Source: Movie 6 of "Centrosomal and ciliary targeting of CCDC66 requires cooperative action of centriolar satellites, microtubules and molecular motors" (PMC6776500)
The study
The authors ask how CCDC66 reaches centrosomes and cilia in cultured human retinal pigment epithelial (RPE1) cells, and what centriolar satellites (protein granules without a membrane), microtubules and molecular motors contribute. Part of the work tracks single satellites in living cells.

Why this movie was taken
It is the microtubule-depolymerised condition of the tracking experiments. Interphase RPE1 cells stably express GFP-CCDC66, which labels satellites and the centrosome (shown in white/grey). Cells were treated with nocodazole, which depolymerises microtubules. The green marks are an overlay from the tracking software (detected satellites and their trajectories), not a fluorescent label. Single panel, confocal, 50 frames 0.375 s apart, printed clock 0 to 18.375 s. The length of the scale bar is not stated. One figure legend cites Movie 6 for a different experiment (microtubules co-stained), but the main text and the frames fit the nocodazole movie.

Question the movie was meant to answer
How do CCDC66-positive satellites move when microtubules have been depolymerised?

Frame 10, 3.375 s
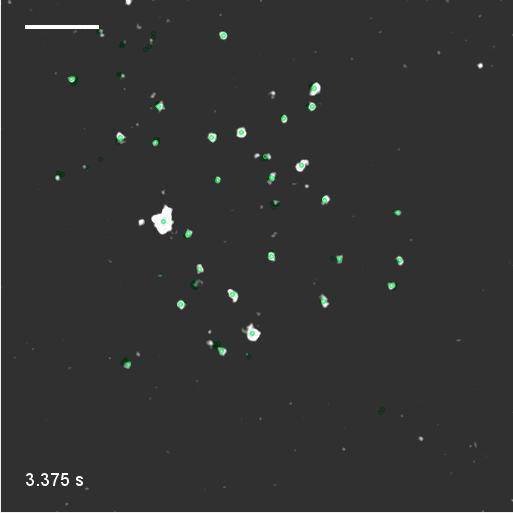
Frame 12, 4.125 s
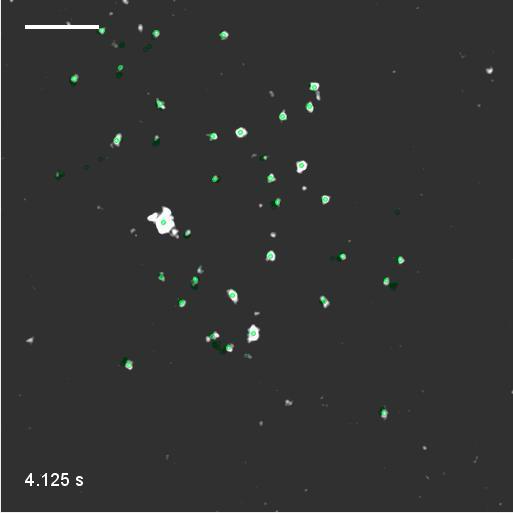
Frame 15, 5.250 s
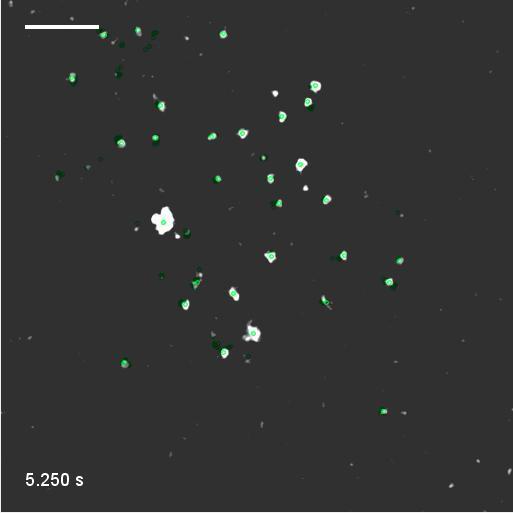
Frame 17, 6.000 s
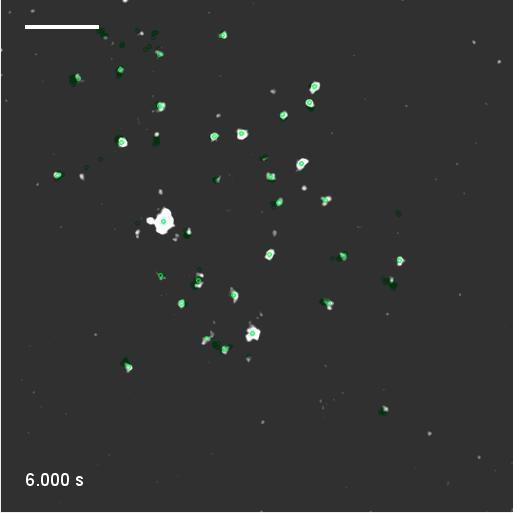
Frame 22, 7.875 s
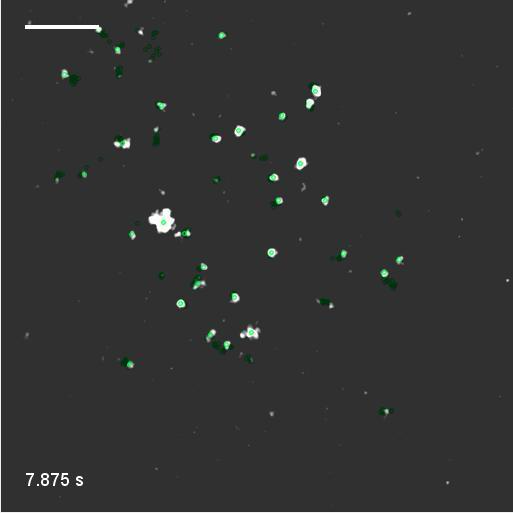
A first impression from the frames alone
Possible approach, stay and slow departure of one satellite at the centrosome without microtubules. A distinct spot stands clear of the body's left side at 3.375 s. By 4.125 s it is gone and a lobe is attached to that side. The lobe stays close, alternately joined and separate, until about 9.75 s. From about 8.25 to 13.5 s a spot there moves outward in small, consistently directed steps totalling about one granule width, then stops near the distance where the first spot was seen. It also looks dimmer late on. The notes treat this as lobe turnover and weak outward drift. Read as one satellite, it gives two preferred distances, touching and standing off, with a stay of several seconds between them. That would suit short-range adhesion to pericentriolar material or a local elastic tether, and perhaps cargo transfer if the dimming is real. Identity between 3.375 and 4.125 s is inferred, because the intermediate frame is not on the sheets. Two neighbouring satellites trading focus remains a strong alternative.

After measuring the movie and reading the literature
Granule leaves centrosome; its earlier arrival is unproven
In one nocodazole-treated cell, one protein granule touching the centrosome moved off by about half a micrometre and then drifted partly back, but the movie does not show that the same granule had arrived earlier, kept two preferred distances or lost material.

This rests on one event in one cell. Granule identity, depth and true brightness cannot be tested in a clipped, single-plane movie, and no second nocodazole cell with this label is available.

Centriolar satellites are membrane-less granules that crowd around the centrosome, normally moved or held by microtubules. The first reader proposed that, with microtubules removed, one satellite approached the centrosome, stayed, left slowly and stopped at a second preferred distance, perhaps after giving up material.

Part of this is seen. A free spot lies left of the body in frame 10, a larger lobe is attached in frames 12-27, and a granule then separates, moving from 17 to 24 px from the centre between frames 30 and 38, about 0.4 um in 3 s. The separation holds across five display thresholds.

The story joining these pieces is not supported. The lobe's seat was already filled in frames 1-11; its signal doubles in frames 12-27 and is nearly gone only after the departure (4218, 8782, 1019). In frame 10 shoulder and free spot are present together. In frame 11, not seen by the first reader, the spot is gone and the body is no larger. The granule does not stop at the outer distance but returns to about 19 px, and its free positions form one broad distribution. The dimming starts when the tracking marker is drawn on the spot.

How directed is the departure? Its persistence is exceeded by 7 of 27 other tracks and its displacement by 10, and random walks reproduce both. Against that, seven outward steps in a row is matched or beaten by only 1 of 27 tracks, and shuffling gives p = 0.023. Also against my reading, signal at the seat jumps at frame 12, and contact lasts longer than a simple random walk favours. A short push, adhesion, or fusion with the frame-10 spot therefore stays possible.

The best reading is a granule loosely seated against the centrosome that moves off and partly back, with a second granule briefly in view beforehand. That the early shoulder is a satellite, and that diffusion drives the motion, are inferences.

The paper already reports satellites fusing with and splitting from the centrosome (Fig. S7, Movies 3-5) and Brownian movement in nocodazole. Rootletin fibres are a proposed docking site whose PCM1 binding survives nocodazole. What is left is one unremarked separation in a nocodazole-treated cell. Microtubule loss was shown by the authors in parallel fixed cells, not in this one.

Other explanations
1. One satellite arrives (frame 10), docks and leaves (first reader). About 10%. For: lobe bigger from frame 12. Against: seat filled in frames 1-11 and empty only afterwards; frame 11 shows no transit position and no enlarged body; about 8 px in two frames, when typical mean steps are 1-2.5 px. If the early shoulder was body shape this objection weakens.
2. The arriving satellite joins one already seated and they leave together. About 12%. For: seat plus outer signal in frame 10 (9703) is close to seat signal in frame 12 (9540). Against: seat signal falls to 4805 by frame 18, then rises to about 11000 by frame 21; display clipped; frame 11 empty.
3. Elastic tether or two preferred distances. About 5%. For: return after frame 38; two clusters when attached and free frames are pooled; long contact. Against: free positions alone form one broad distribution from 16 to 24 px (one component preferred, BIC difference -6.4).
4. Brief directed push or flow away from the centrosome (not microtubule transport if the drug worked). About 5%. For: seven outward steps, shuffle p 0.023. Against: immediate return; persistence and displacement ordinary.
5. Cargo transfer shown by dimming: under 3%, and overlapping with 1 or 2. The colour change starts with the tracker marker; not measurable.
6. Field drift, duplicate frames, threshold effect. Rejected: sampled common drift at most 0.9 px; consecutive frames all differ; detachment holds across five thresholds.

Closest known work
PMC6776500 (source; opened) is the nearest. Same: label, cell line, satellite-centrosome fusion and splitting, Brownian motion in nocodazole. Left as new: only that one separation is visible in the nocodazole movie.
PMC10901237 (opened by search words): CROCC/rootletin fibres as docking site for satellites; FLAG-CROCC/PCM1 association persists in nocodazole. Differs: fixed cells and co-immunoprecipitation, no single-satellite dynamics.
PMC3595297 (opened by search words): satellites disperse in nocodazole while FOP stays at centrioles; fixed HeLa cells.
PMC5219025 (abstract only): review; satellites constantly move around the centrosome.

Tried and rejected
Intensity for cargo transfer: unusable (clipping, overlay colour). Two preferred distances: pooled fit favours two clusters but is biased by segmentation of attached frames; free frames alone favour one. Directed transport: persistence and displacement ordinary, but run length is at the upper end, so 'no more directed than other granules' was withdrawn. Threshold effect: separation holds from 60 to 180. Drift and repeated frames: not the cause. Repeat in Movie 9: no comparable body.

